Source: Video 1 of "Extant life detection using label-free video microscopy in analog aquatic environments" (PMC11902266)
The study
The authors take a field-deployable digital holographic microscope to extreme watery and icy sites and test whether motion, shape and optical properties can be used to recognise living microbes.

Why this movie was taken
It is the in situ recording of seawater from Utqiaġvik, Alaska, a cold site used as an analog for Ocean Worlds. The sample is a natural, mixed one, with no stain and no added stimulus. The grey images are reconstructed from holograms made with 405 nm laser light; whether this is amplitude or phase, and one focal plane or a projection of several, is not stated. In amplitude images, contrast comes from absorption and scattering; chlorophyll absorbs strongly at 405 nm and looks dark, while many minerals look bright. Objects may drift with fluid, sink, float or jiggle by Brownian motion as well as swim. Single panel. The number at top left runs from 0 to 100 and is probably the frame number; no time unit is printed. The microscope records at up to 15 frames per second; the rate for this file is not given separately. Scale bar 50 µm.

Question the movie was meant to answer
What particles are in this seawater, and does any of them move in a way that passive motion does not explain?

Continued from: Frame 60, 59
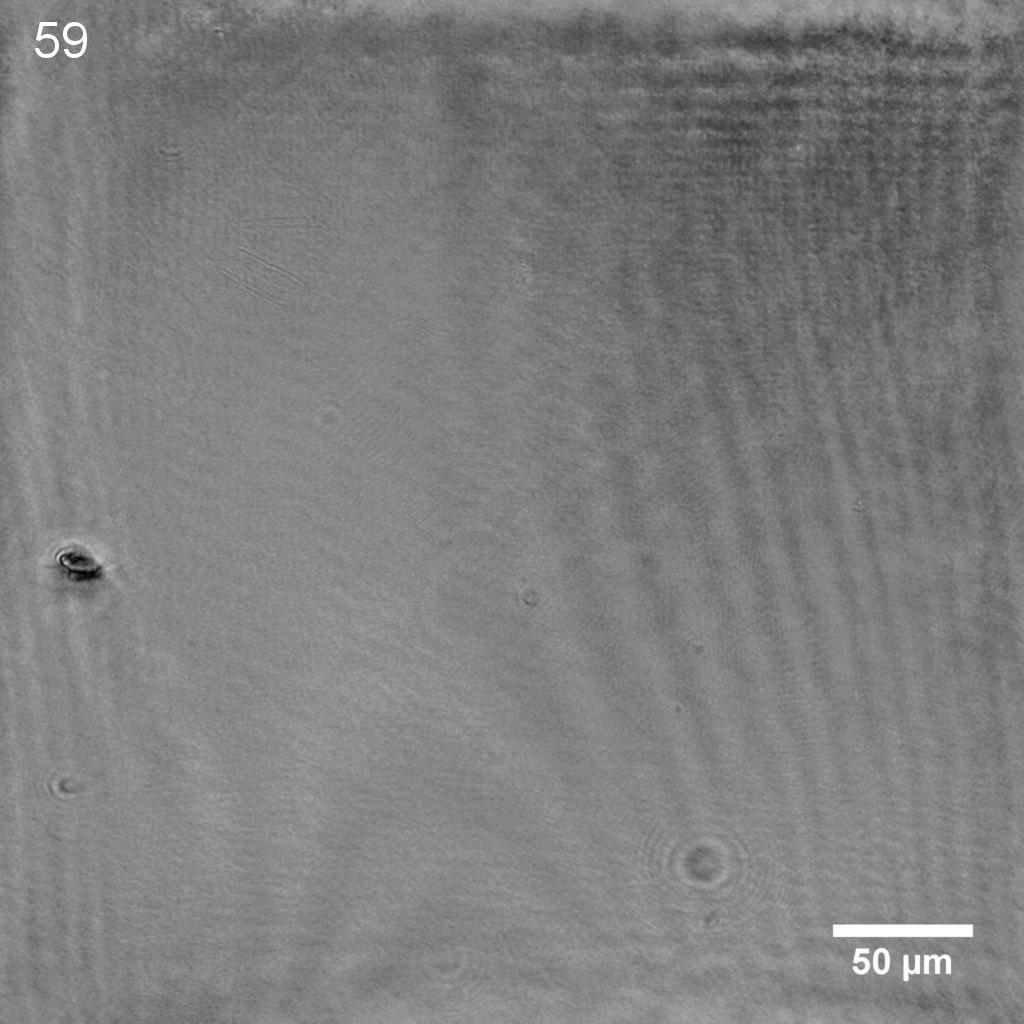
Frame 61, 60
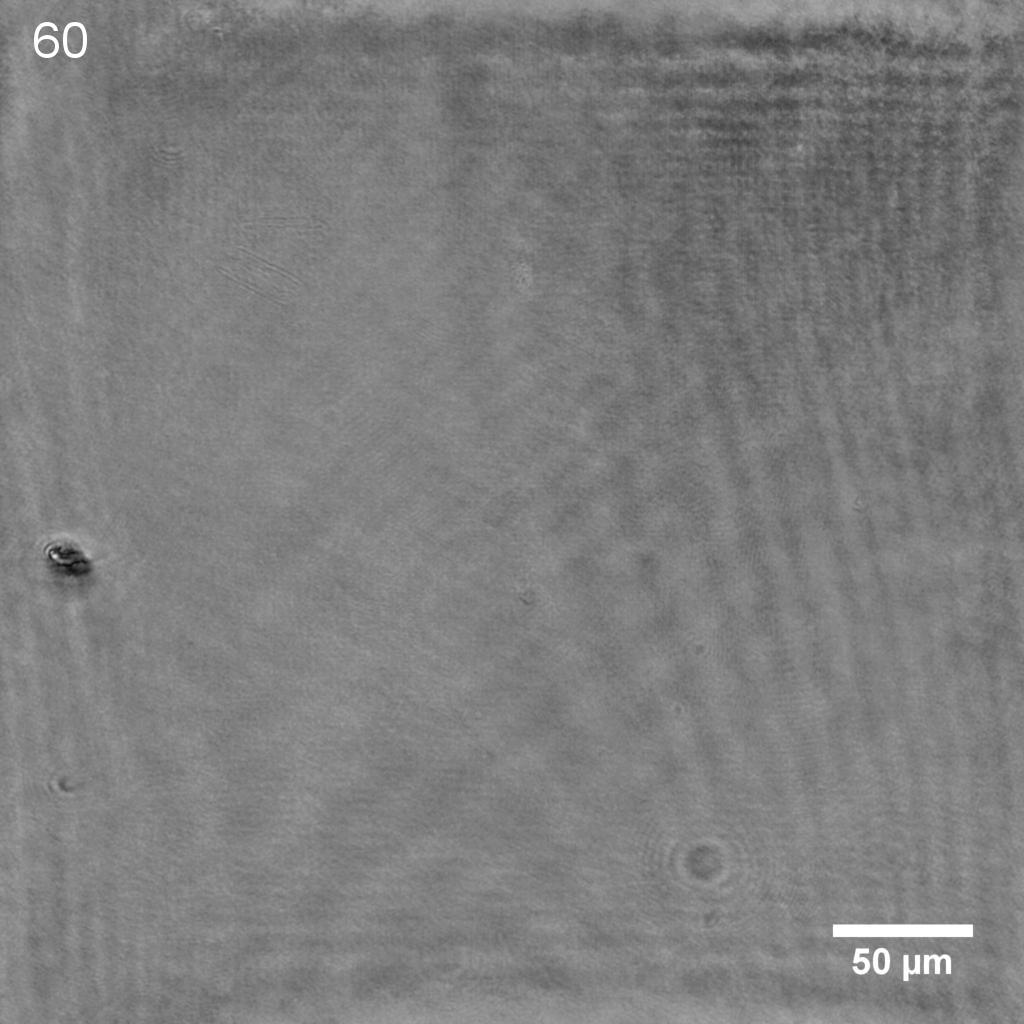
The large particle continues its run, as a flagellate would with its propulsion still working against drag. In one frame it moves about 4 µm, close to the smaller of the last two steps and nominally 60–65 µm/s. The blunt end still leads and the long axis barely turns, so it shows no new steering or stop.

Shared drift supplies little of this travel. The faint neighbour nearest to it shifts about 0.7 µm and the large ringed particle about 0.6 µm, mostly across its main course, while a small central particle moves about 1 µm in nearly its direction. Even if all lie in the same flow, about 3–4 µm, or at least 45 µm/s, is the large particle's own. Its neighbours differ from one another in direction, so this cannot be a shift of the whole image.

The dark material and bright interior rearrange again, probably through slight rolling or refocusing. This single step fits continued swimming, but the evidence against passive sinking still rests on the earlier turns and changes of speed.

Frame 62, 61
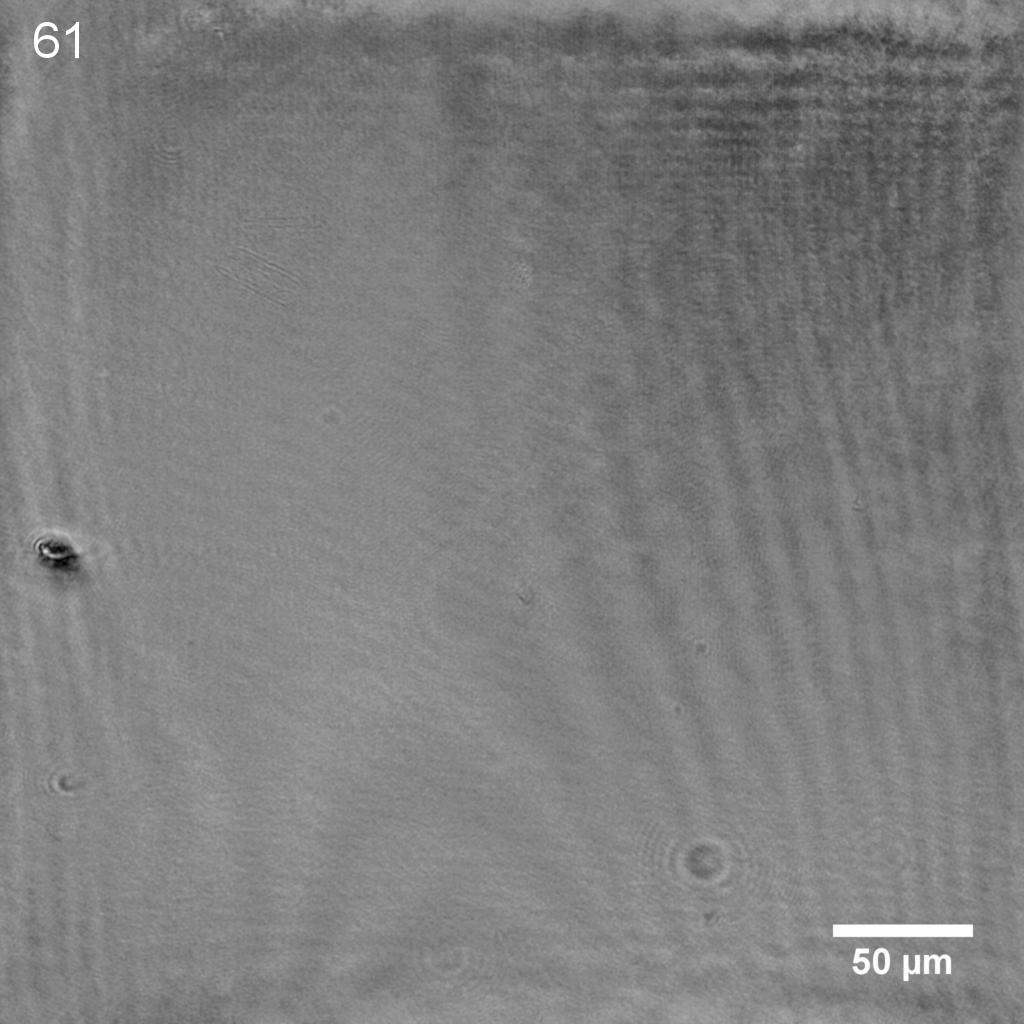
The large particle continues its straight run, as a flagellate does while its propulsion works steadily against drag. It moves a little over 4 µm in this one frame, nominally about 65 µm/s and almost equal to the previous step. The blunt end leads, the tapered end trails, and the travel stays nearly parallel to the long axis, which barely turns.

The water contributes little: the nearest faint neighbour shifts less than about 0.5 µm, and the small central particle moves only about 1 µm, partly in the same direction. If they share its depth, more than 3 µm of the travel is the large particle's own. A longer frame interval alone would have enlarged the neighbours' steps too.

The bright interior narrows and shifts within the body, probably through rolling or refocusing. Swimming remains favoured, though this steady step adds no new manoeuvre.

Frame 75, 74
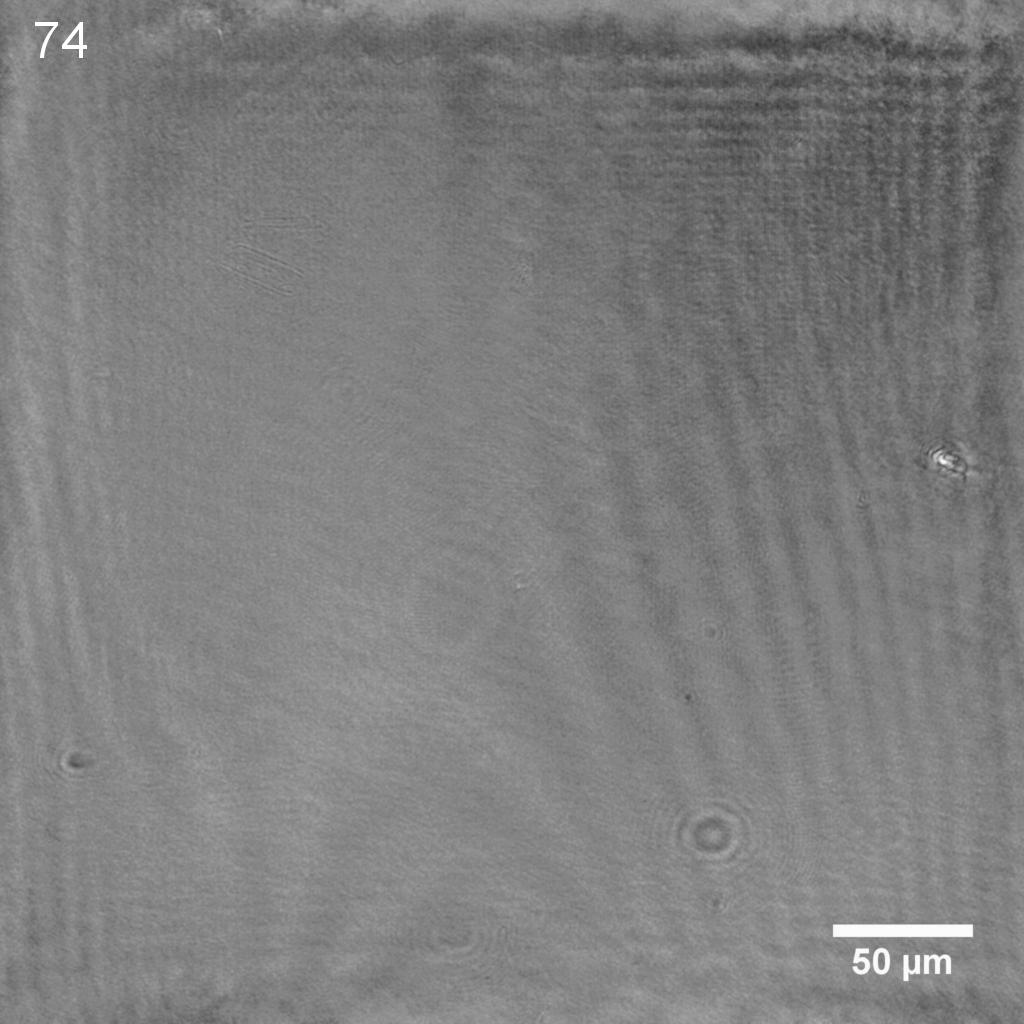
The large particle keeps its run until it crosses the edge of the field between about clock 63 and 66, as a flagellate does when it holds a heading. At about clock 64–66 its front appears at the opposite edge, nearly level with the exit, while its rear is still leaving. The mostly bright body seen afterwards is therefore almost certainly the same particle, wrapped round by the hologram reconstruction. Its brighter look should not be read as lost pigment or a mineral grain.

Joined up, the path covers about 60 µm in 13 frames, inflated by missing frames near clock 62 and 66. From clock 71 to 74 it moves only about 7 µm while the drifters move nearly 3 µm, a much smaller excess than before, so its propulsion has probably weakened. The drifters move about 5–10 µm in all, supplying only a minority of its travel.

The small central particle fades around clock 63–68 over a mark that then stays fixed, so it has either left focus or stuck to a surface. A second, out-of-focus body comes in across another edge around clock 70. Its partial ring at the opposite edge had crept at drift-like speed until about clock 65 and then sped up, so it too may have begun to swim.

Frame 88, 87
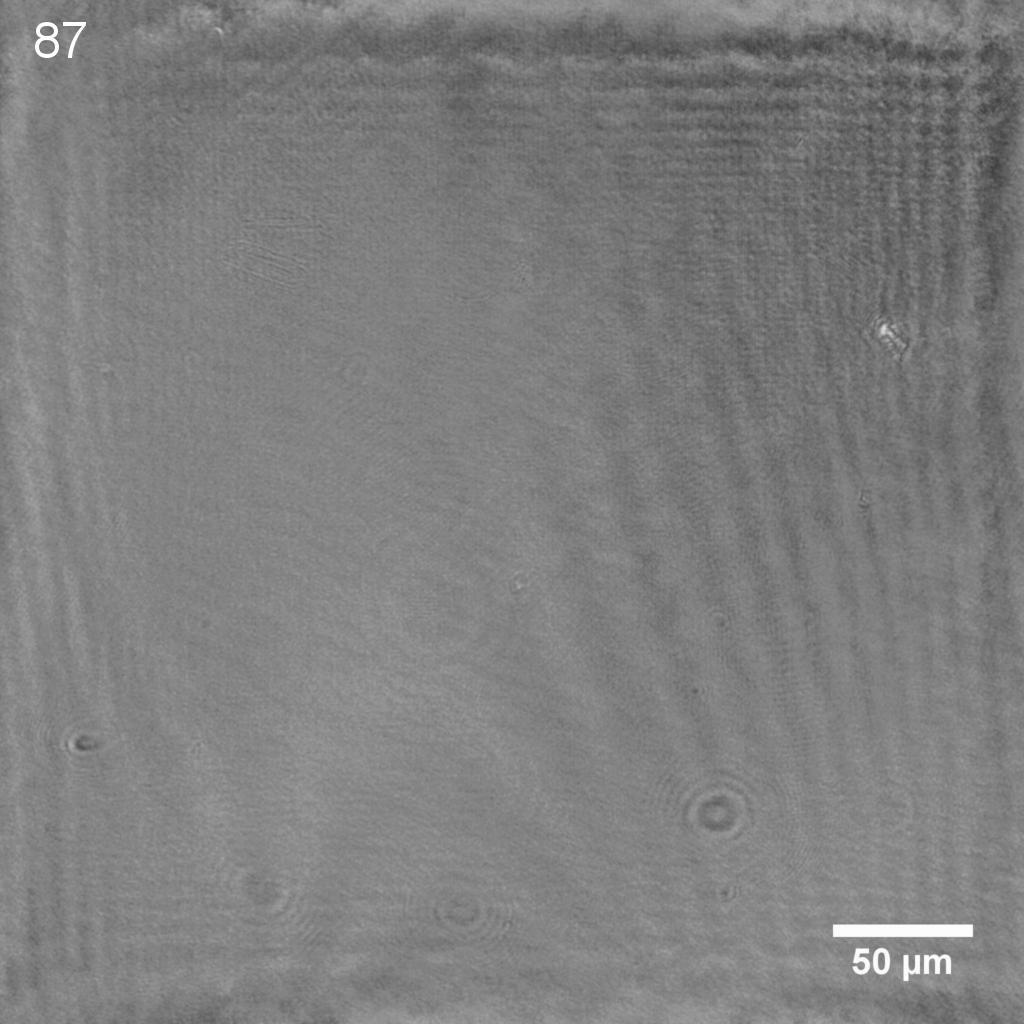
The large particle, almost certainly the same organism continued across the wrapped edge, keeps travelling and curves gradually, as a flagellate steering under power would. It covers about 50 µm in 13 frames, mostly in steps of 2–4 µm, or about 45 µm/s at 15 frames per second. Its long axis swings roughly 20–30° and its course bends in the same sense, though its bright, fringed image no longer shows clearly which end leads.

Its two largest steps, about 7 and 10 µm, coincide with enlarged steps of the drifters, so they reflect missing frames rather than bursts. Against the drifters it still recovers after clock 74, moving about ten times as far as they do at first and six to seven times later, so the weakening did not last. Most drifters move about 4–8 µm together, including a dark, compact one on the far side. That drift may add to the large particle's main travel but opposes its sideways component of about 20 µm.

The second, ringed body now travels steadily too, covering nearly 40 µm, about six times the drifters' travel. It could be another swimmer. Sustained, curving motion across the shared flow supports swimming for the first, with flagella still unresolved.

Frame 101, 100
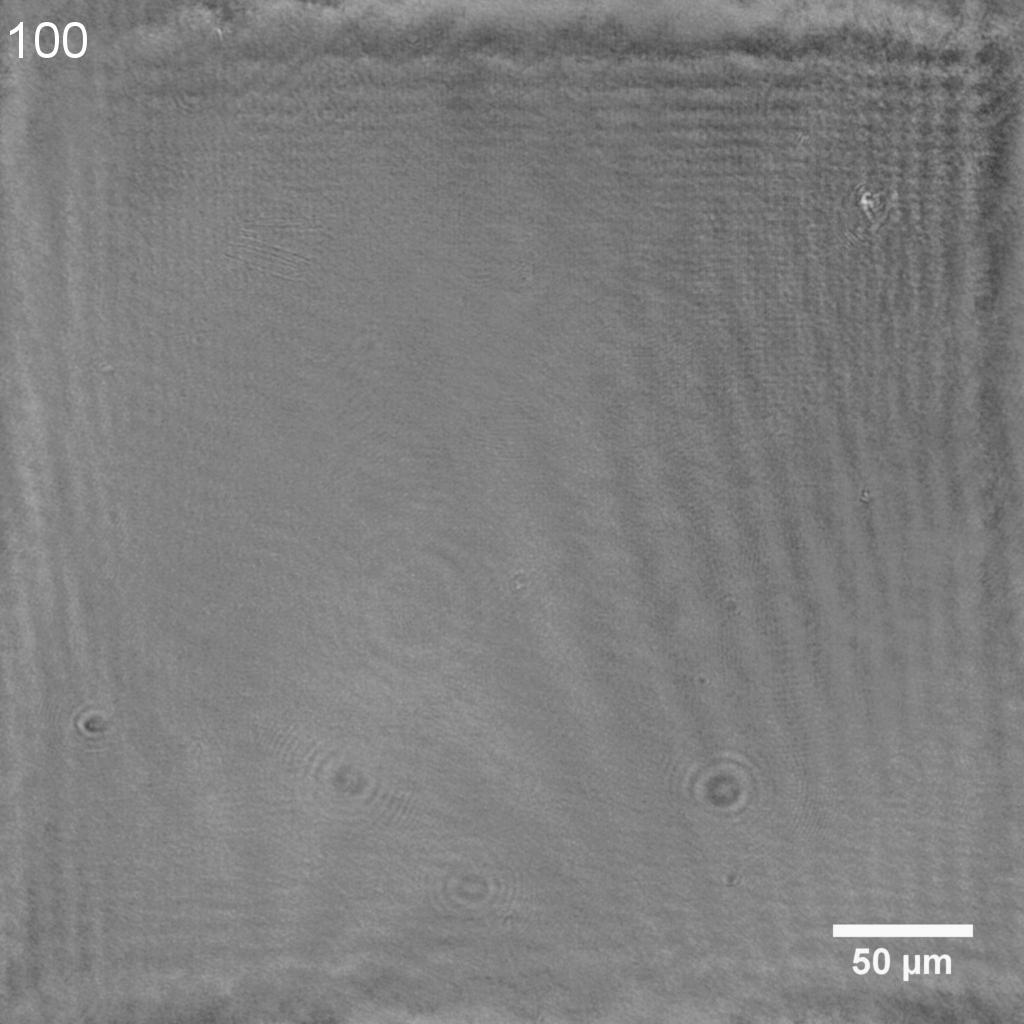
Two particles are still travelling far beyond their neighbours. The first is the large one, probably still a flagellate under steady propulsion. It covers about 47 µm in 13 frames without a pause and with only a slight bend in its course; its ordinary steps, about 2.5–3 µm, give some 40 µm/s at 15 frames per second. Traceable drifters move about 4–9 µm together, so drift may supply up to a fifth of its main travel but opposes its sideways component. Its fringed outline still hides which end leads.

The second is the faint, ringed particle in the opposite part of the field. It moves about 49 µm, its steps lengthening mainly where the drifters' do, on a course some 45° from the first. It travels in roughly the drift's direction but six to seven times as far, and the slow out-of-focus rings elsewhere give no sign of such fast flow at other depths. It is therefore probably another swimmer, though its own depth is unknown. Its image becomes more compact and elongated, probably through refocusing or turning.

Overall, passive motion poorly explains the large particle's turns, near-pause and renewed run. Active swimming is strongly favoured for it, though its flagella and identity remain unresolved.

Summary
Microbes in this sparse Arctic seawater live where viscosity stops motion almost at once, so any cell that keeps moving against the local flow must keep spending energy. Most sharp particles share a slow current; broad out-of-focus rings drift just as slowly but differently, so flow varies with depth. One body, 12–17 µm long, behaves differently, probably a flagellate or small dinoflagellate. It turns with its blunt end leading (clock 0–16), then runs and curves at about 40 µm/s (16–36). It slows until drift explains nearly all its travel (36–48), swings roughly 50° and runs at about 65 µm/s (48–62), and crosses the edge near 63–66. Its front appears at the opposite edge while its rear is still leaving, so reconstruction has wrapped the same organism. It weakens briefly (71–74), then continues at about 40–45 µm/s to 100. A second, faint body speeds up from about 65 and travels fast to the end. Speeds come from ordinary steps at an assumed 15 frames per second. Timing is uneven: clock 10 repeats clock 9, and about every ninth interval all particles step two to four times further.

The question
The movie answers largely yes for one particle. Brownian motion is far too weak. Uniform drift fails because neighbours move less and sometimes oppositely. Steady sinking does not fit a near-pause, turn and renewed run (42–62). Uneven timing cannot produce this, because it stretches the drifters' steps as well: relative to them, the particle's travel falls from about seven times to about one, then rises to ten. Depth-dependent flow exists, but wherever it can be seen it is several times too slow. Active swimming is therefore strongly favoured, though no flagella are resolved. Its speed lies within the published range for flagellates, whose median is 127 µm/s (PMC6634970), and near the 50 µm/s reported for fast eukaryotes in Greenland sea-ice brine (PMC4728210). The second traveller is probably another swimmer, less certainly. Most other particles look passive, with unknown composition. Dark material in the large body could be pigment, but unstated contrast and its bright look after 65 prevent identification.

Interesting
1. The large particle nearly pauses, reorients, then runs faster. This could be a flagellar run-and-turn search, or a response to a stimulus. I am fairly confident of the sequence, not its cause. Three-dimensional tracking of many cells with recorded frame times, with and without light or prey, would test it.

2. The blunt end consistently leads before clock 65, while the bright interior rearranges. Helical swimming with body rolling could do this, giving the cell a definite front. Polarity is fairly secure; rolling is uncertain, since refocusing looks similar. Faster, high-resolution imaging of flagella, followed by single-cell sequencing, would test it.

3. A small central particle wanders unlike the drifters. It moves about 35 µm against their sideways drift (0–25), goes with them (25–45), then heads away again (45–63) while passing through focus, and fades over a fixed mark. It could be a weak swimmer that reaches a surface, or a particle changing depth through differently moving layers. Confidence is low. Depth-resolved tracking, compared with killed seawater, would separate these.

